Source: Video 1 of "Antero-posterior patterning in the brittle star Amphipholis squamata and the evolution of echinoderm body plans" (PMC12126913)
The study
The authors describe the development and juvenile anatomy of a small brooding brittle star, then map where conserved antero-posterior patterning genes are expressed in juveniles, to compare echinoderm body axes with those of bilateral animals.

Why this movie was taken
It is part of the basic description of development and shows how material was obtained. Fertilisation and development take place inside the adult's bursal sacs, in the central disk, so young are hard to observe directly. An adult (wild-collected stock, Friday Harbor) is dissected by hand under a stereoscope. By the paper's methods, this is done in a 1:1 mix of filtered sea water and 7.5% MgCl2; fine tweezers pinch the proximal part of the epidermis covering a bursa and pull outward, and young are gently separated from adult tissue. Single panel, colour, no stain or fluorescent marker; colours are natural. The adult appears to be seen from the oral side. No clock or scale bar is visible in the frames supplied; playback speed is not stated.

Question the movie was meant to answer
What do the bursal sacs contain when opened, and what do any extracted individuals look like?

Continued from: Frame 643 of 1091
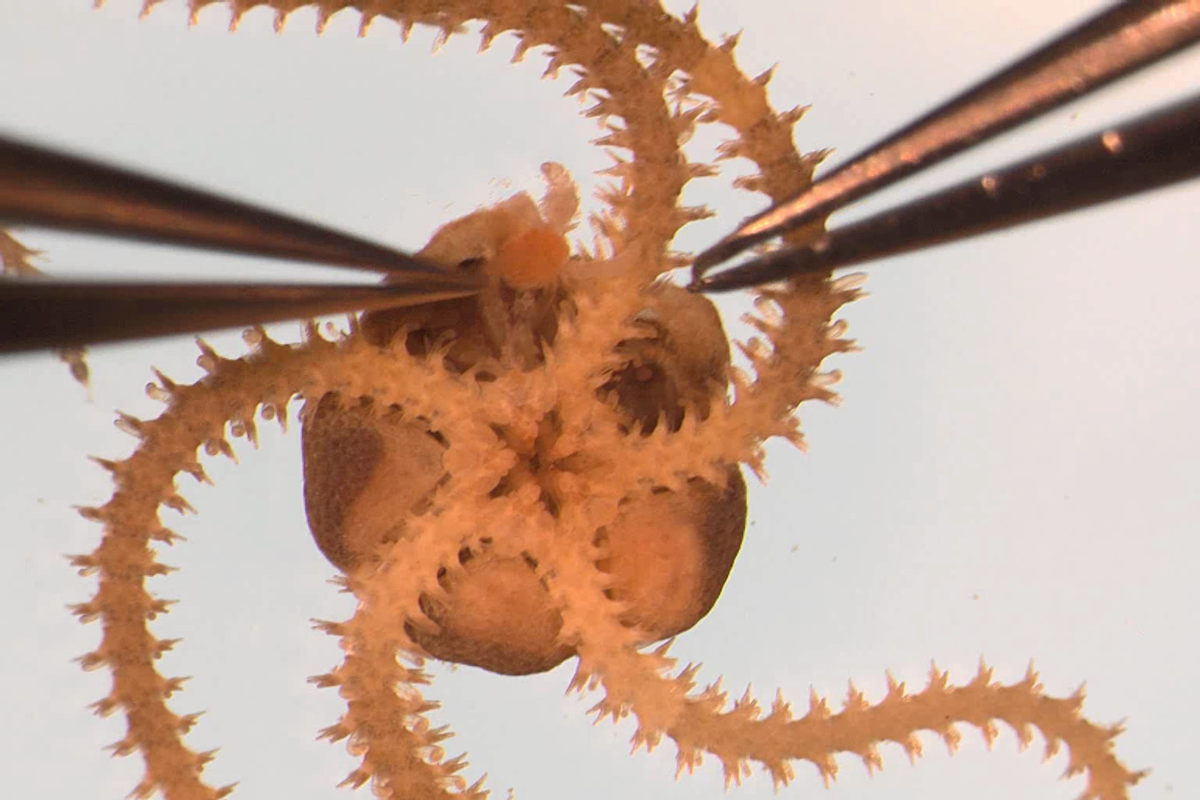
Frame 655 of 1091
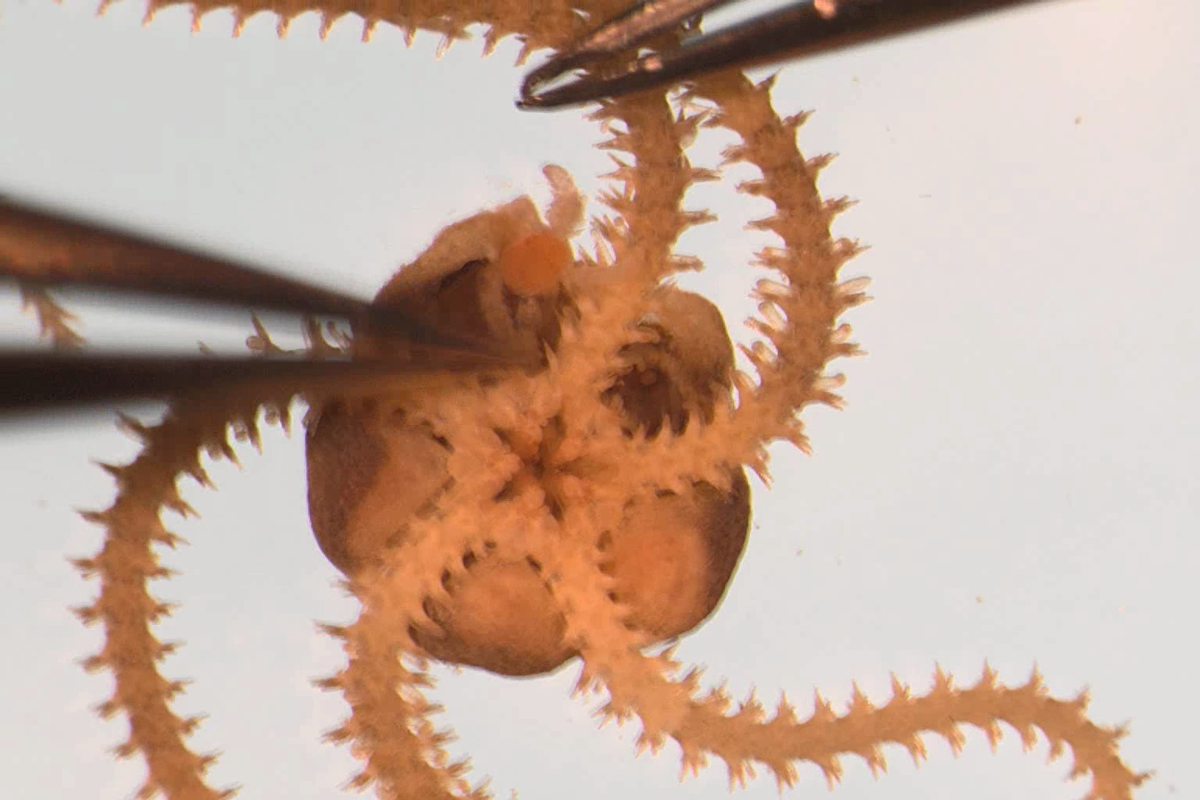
The juvenile stays at the mouth of the opened bursa although neither pair of tweezers now holds its disk, so pinning by the torn wall, suggested in my last note, becomes less likely. The bracing tips slide off the wall toward the adult's arm base and jaw frame, uncovering more of the dark, empty-looking part of the cavity. The small orange disk neither slips back nor drifts away, and its pale trailing arms still run inward. They are probably snagged on the bursal lining or on spines. A persisting attachment to the wall is also possible, and the bracing tips, now close to the inner ends of those arms, could be trapping them. With no pull applied, this interval cannot separate these options.

The juvenile's free arm keeps its curl, and the adult's arms and tube feet hold their positions after release, so neither animal shows a visible escape response, consistent with magnesium relaxation. The other three domes remain closed.

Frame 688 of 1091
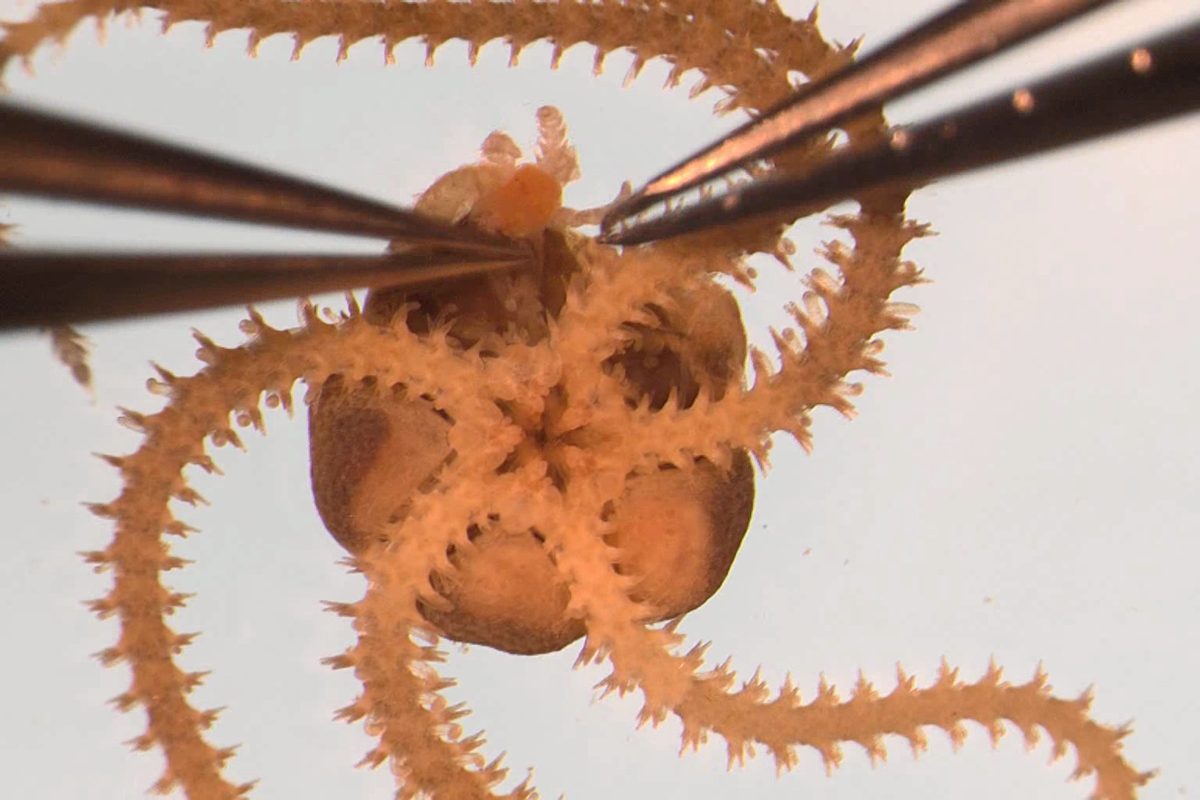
The juvenile is drawn further out of the bursa, and its full five-rayed body plan can now be counted. Three short, pale arms lie free, two pointing outward and one sideways, while two still trail into the cavity. The longest free arm has regular bulges along its length and spines at its edges, supporting the earlier reading of serial segments. The small, lobed sibling lies against the side of this arm.

Two short outward pulls at the juvenile's disk carry it to the adult's margin; after each it slips back, though it ends further out than it began. At the height of the second pull the two inner arms straighten and differ: one ends in a free, rounded tip partway down the hollow, while the other continues toward the adult's arm base. Only that second arm is therefore a good candidate for the hold. It stays in the cavity even when the bracing tips have moved out to the disk, so trapping by those tips now looks unlikely. Snagging on lining or spines would fit, as would a remaining attachment to the bursal wall. The slight return could be recoil of stretched tissue or simply drag from the moving tips.

The adult's neighbouring arm is pushed aside and bends without visible resistance or breakage, consistent with magnesium relaxation. The three closed domes are unchanged.

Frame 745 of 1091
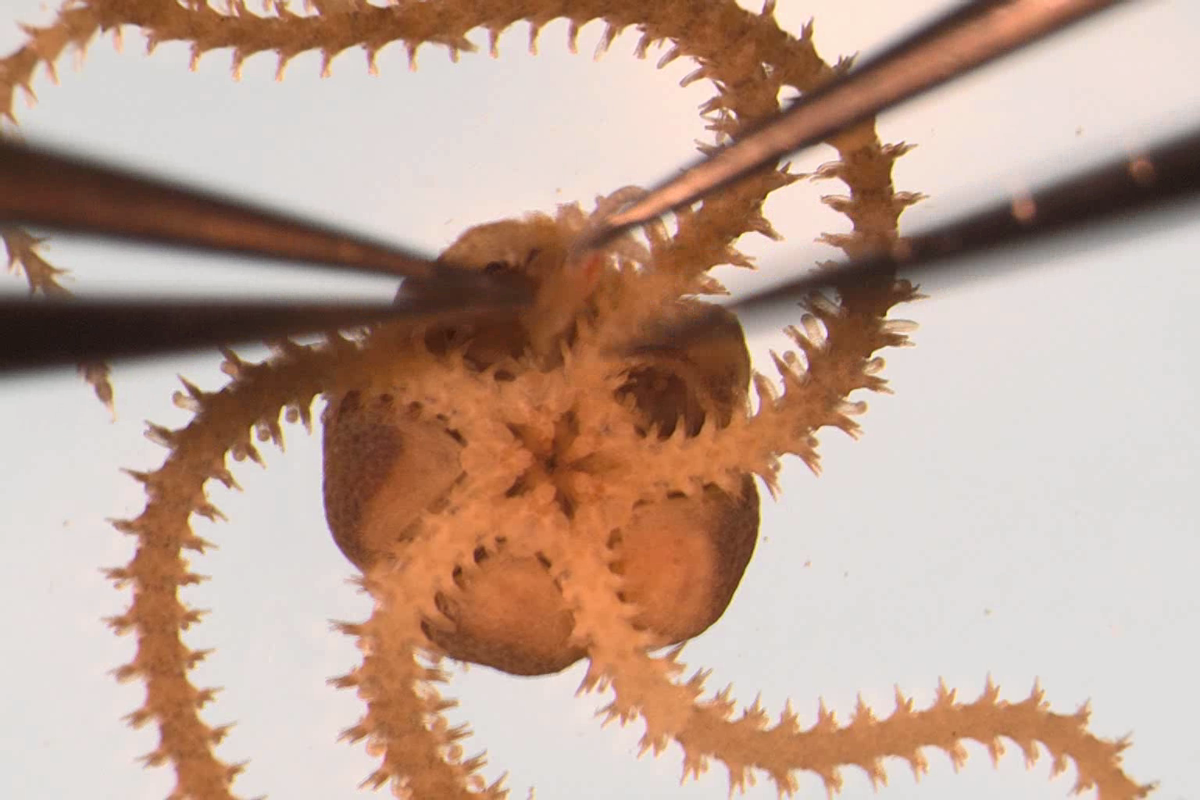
The juvenile is still held in the bursa after another outward pull, and the hold seems to come from inside the cavity. As the pull peaks, its disk turns on edge against the adult's arm base, and at least one pale arm runs fairly straight back into the hollow. When the pulling tweezers let go completely, that arm takes on a gentle curve, while the disk stays at the margin instead of drifting off. This looks like slackening of a loaded arm, so its tip or spines are probably caught on the lining. Attachment to the bursal wall remains possible, and the second tweezers, still beside the juvenile at release, may have helped hold it.

The lifted wall also gives the clearest view so far into the bursa, which looks deep and dark with no further young inside, though its recesses are hidden. The younger sibling lies outside, perched on the margin beside the juvenile's free arms. By the end, the second tweezers have opened over the juvenile, hiding much of it. The adult's arms and the three closed domes are unchanged.

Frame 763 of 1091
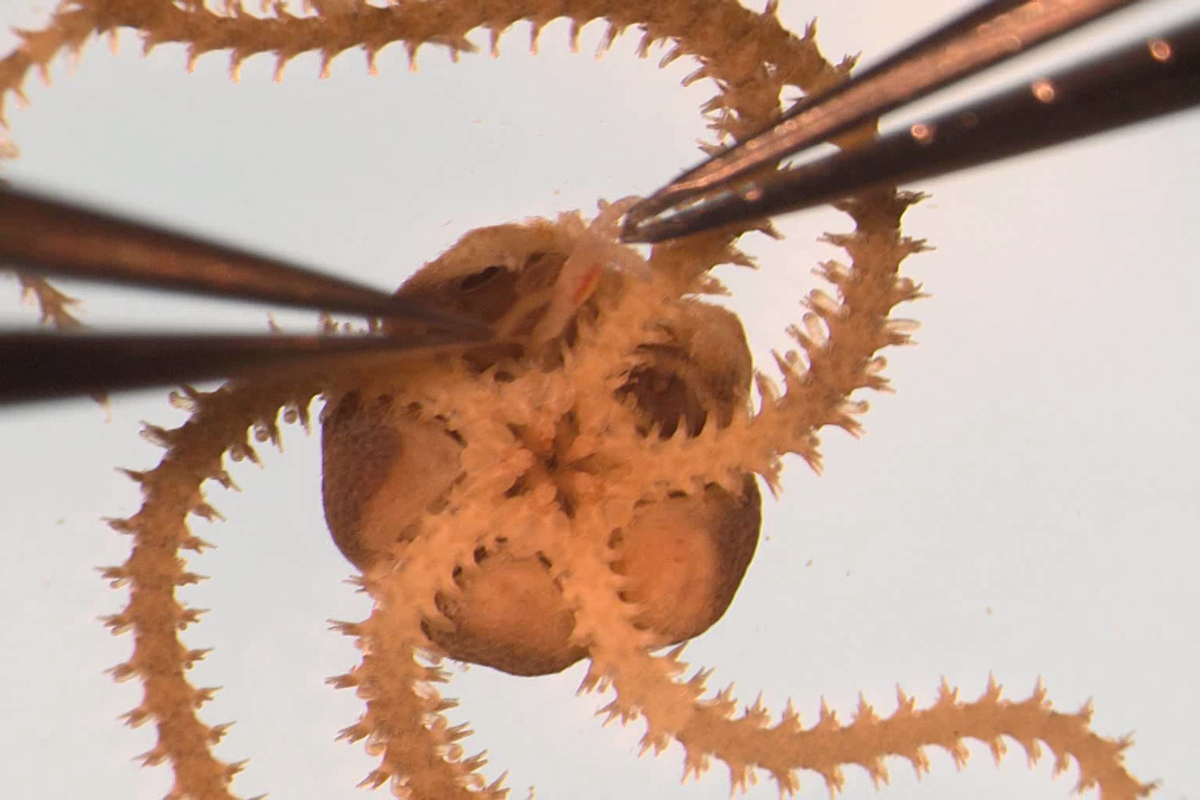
The juvenile has been pulled outward again but is still not free, so its hold on the bursa outlasts another tug. The opened tips close down over it deep in the cavity, then draw back to the disk margin, ending on or beside one of its outer pale arms. Its disk stays at the edge of the cavity, turned partly on edge, with a pale inner arm running down beside it to a rounded end or bend, well short of the bracing tips.

Those tips hold something else: a tan, translucent strand stretched across the hollow from near the rim. It matches the adult's tissue rather than the whitish young arms, so it is probably a fold of bursal lining or torn wall. The bracing tips are therefore not clearly gripping the juvenile. Snagging of an arm or attachment to the bursal wall still both fit, and loose lining around the young arms would offer plenty to snag on.

With the tools moved aside, the strongest orange-red colour is confined to the small disk, while the arms are translucent. This fits yolk or gut contents better than overall skin pigment. The rest of the bursa looks hollow, and the adult's arms and closed domes are unchanged.

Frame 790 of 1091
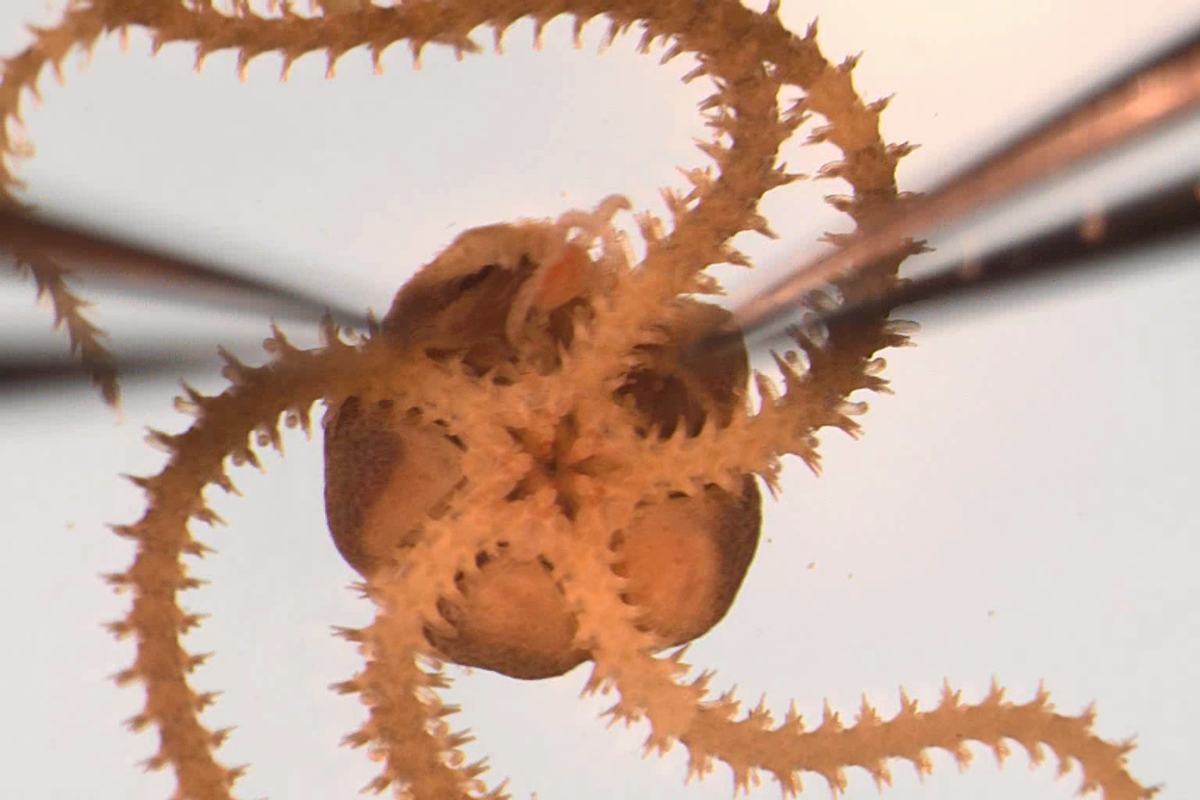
The juvenile is still in the opened bursa, but it now stays there with no tool on it, so the bracing tips cannot be what keeps it in place. The outer tweezers first give one last tug on an outer pale arm and let go. The bracing tips meanwhile drag the tan strand sideways and spread it into a thin, angled sheet, as a membrane such as bursal lining would stretch; the juvenile is not carried with it, so the two are not firmly joined there. The outer tweezers then return and turn the disk from edge-on to nearly face-on. This uncovers a curved inner arm that runs down into the hollow, with a second beside it.

Late in the interval both pairs are clear of the young animal, and its disk settles at the margin. A snag or remaining attachment to the bursal wall elsewhere could still hold it, but once pulling stops it may simply be resting in the cavity.

The curled outer arms survive the repeated tugs without visible breakage. They hardly change posture when released, and the adult's tube feet also stay still, consistent with magnesium relaxation. The three closed domes are unchanged.

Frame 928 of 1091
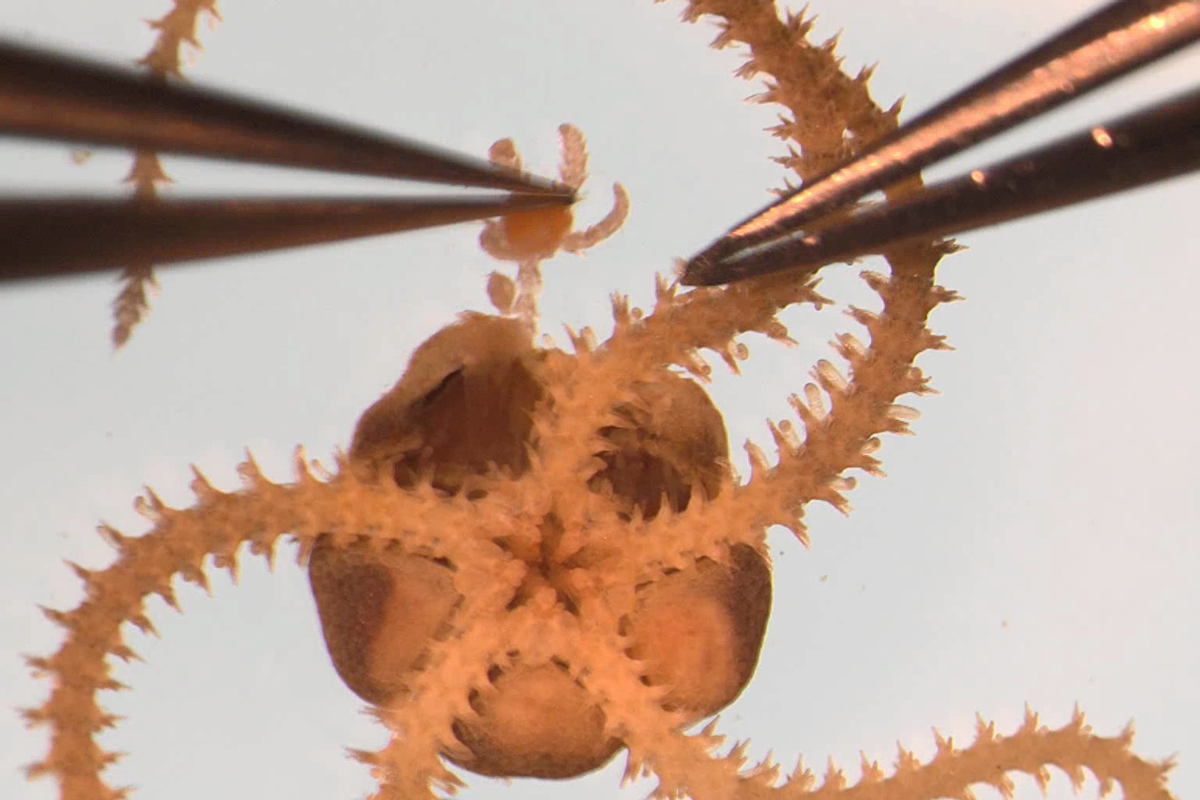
The juvenile's disk now lies wholly outside the adult, but one pale, notched arm still runs back to the rim of the opened bursa beside the arm base. An earlier pull lifts the disk past the margin with two arms trailing inside, and both trailing arms then show rounded ends within the hollow. A faint strand lies beyond one of them, so contact with the lining is not excluded, but firm attachment deep in the bursa looks less likely. The juvenile stays at the edge, untouched, while the adult is shifted and swung round, so my suggestion that it was simply resting is weakened. Once the adult's arm is braced, the next pull carries the disk clear, leaving only this arm behind, probably caught on the torn wall or adult spines.

The younger sibling is also outside. Beside the juvenile it shows blunt points edged with fine spines; as the disk is lifted away it stays on the rim as a separate body, and seen on edge it is a flattened oval. The larger juvenile's arms, now spread free, look stubby, spiny and segmented around the orange disk.

The bursa behind looks empty, as far as the crumpled wall allows. The adult's arms swing passively and its other three domes remain closed.

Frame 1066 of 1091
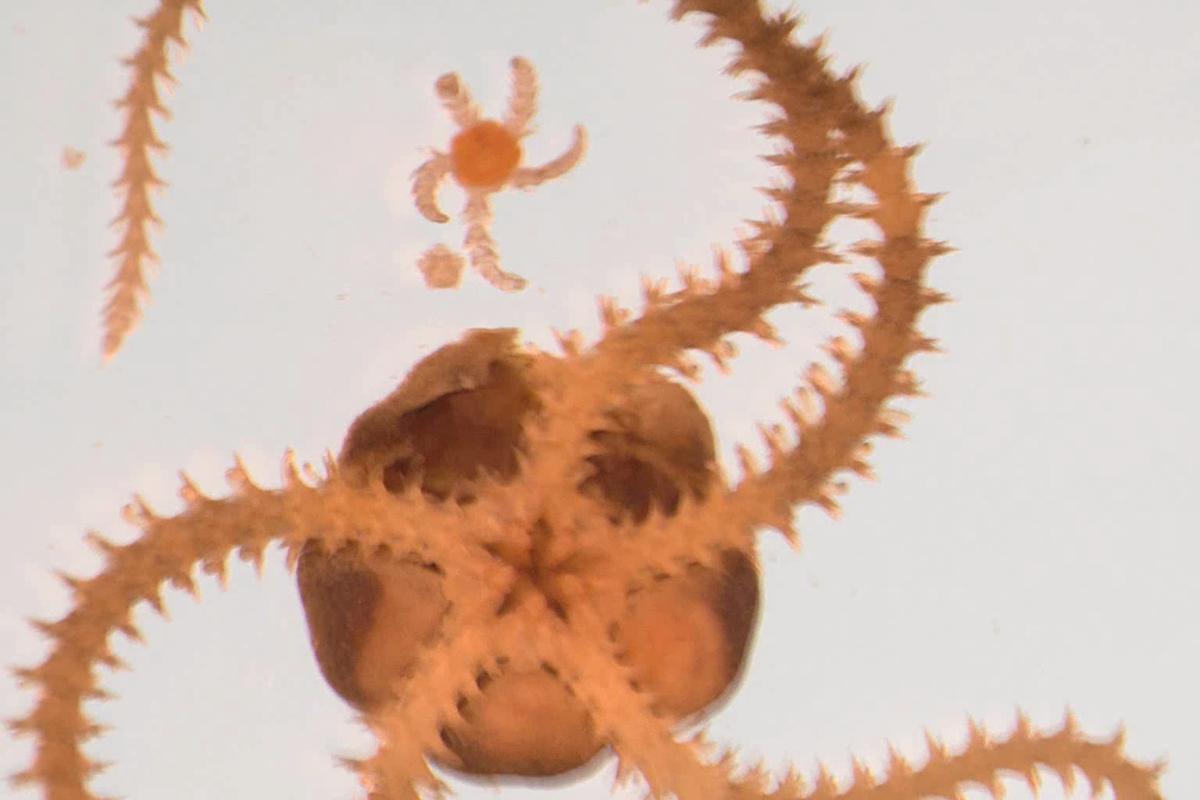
The juvenile is now free of its parent, and its hold ended at an arm tip. Pulls on the disk and on the trailing arm straighten that arm, which shows clear segments and spines, but its curved tip stays at the adult's arm base beside the torn rim. Only when the tweezers reach down to the rim next to the tip and lift there does the arm come away, quickly and whole. Snagging of the tip or its spines on adult spines or torn wall therefore looks much likelier than attachment tissue.

All five arms remain. They measure about 0.8 to 1.6 times the width of the orange disk, and the shorter ones are tilted or curled, so their true lengths may be more alike. The best displayed shows about six segments. In other work, young of this species reach up to 13 arm segments [PMC11659680], so this one may have had further to grow.

The younger sibling is lifted off with the arm and then settles beside it. Nearly pentagonal, about two thirds as wide as the juvenile's disk and a tenth of the adult's, with fine spines at its edge, it has arms that have barely begun to grow.

Once the tools withdraw, neither the young nor the adult visibly changes posture, consistent with magnesium relaxation. The opened bursa looks empty, and the three closed domes remain unexamined.

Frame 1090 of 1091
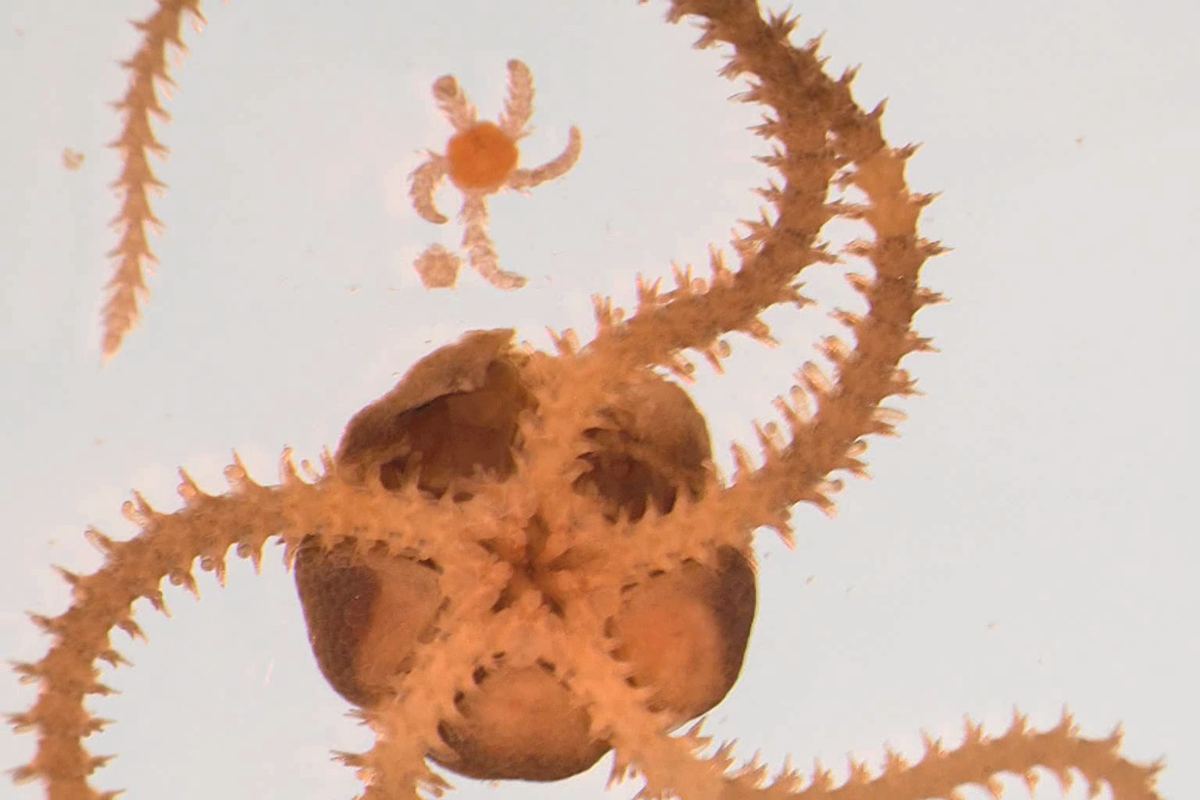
The young and their parent stay still with no tools touching them: the young arms keep their bends, and the adult's tube feet, jaws and arms hold position while everything shifts together slightly. This fits continued magnesium relaxation and cannot show whether the juvenile could crawl or feed by itself.

The small sibling keeps its five-sided outline and spiny edge. Its pale body counts against my suggestion that yolk colours the larger juvenile's orange disk, since yolk should be most abundant early. Other work reports minute eggs and nutrition from the parent's haemal sinus in this species [PMC11304335], and nutritive material in the gut of a brooded juvenile, probably taken up through its mouth [PMC11659680]. The colour is therefore probably gut contents, or pigment gained during brooding.

The opened interradius therefore gave up two young: one armed, five-rayed juvenile and a smaller, earlier stage. Each interradius normally has two bursae, so whether they shared a chamber cannot be told. The three closed interradii were never opened, so whether their domes hold brood, stomach or gonad remains unknown.

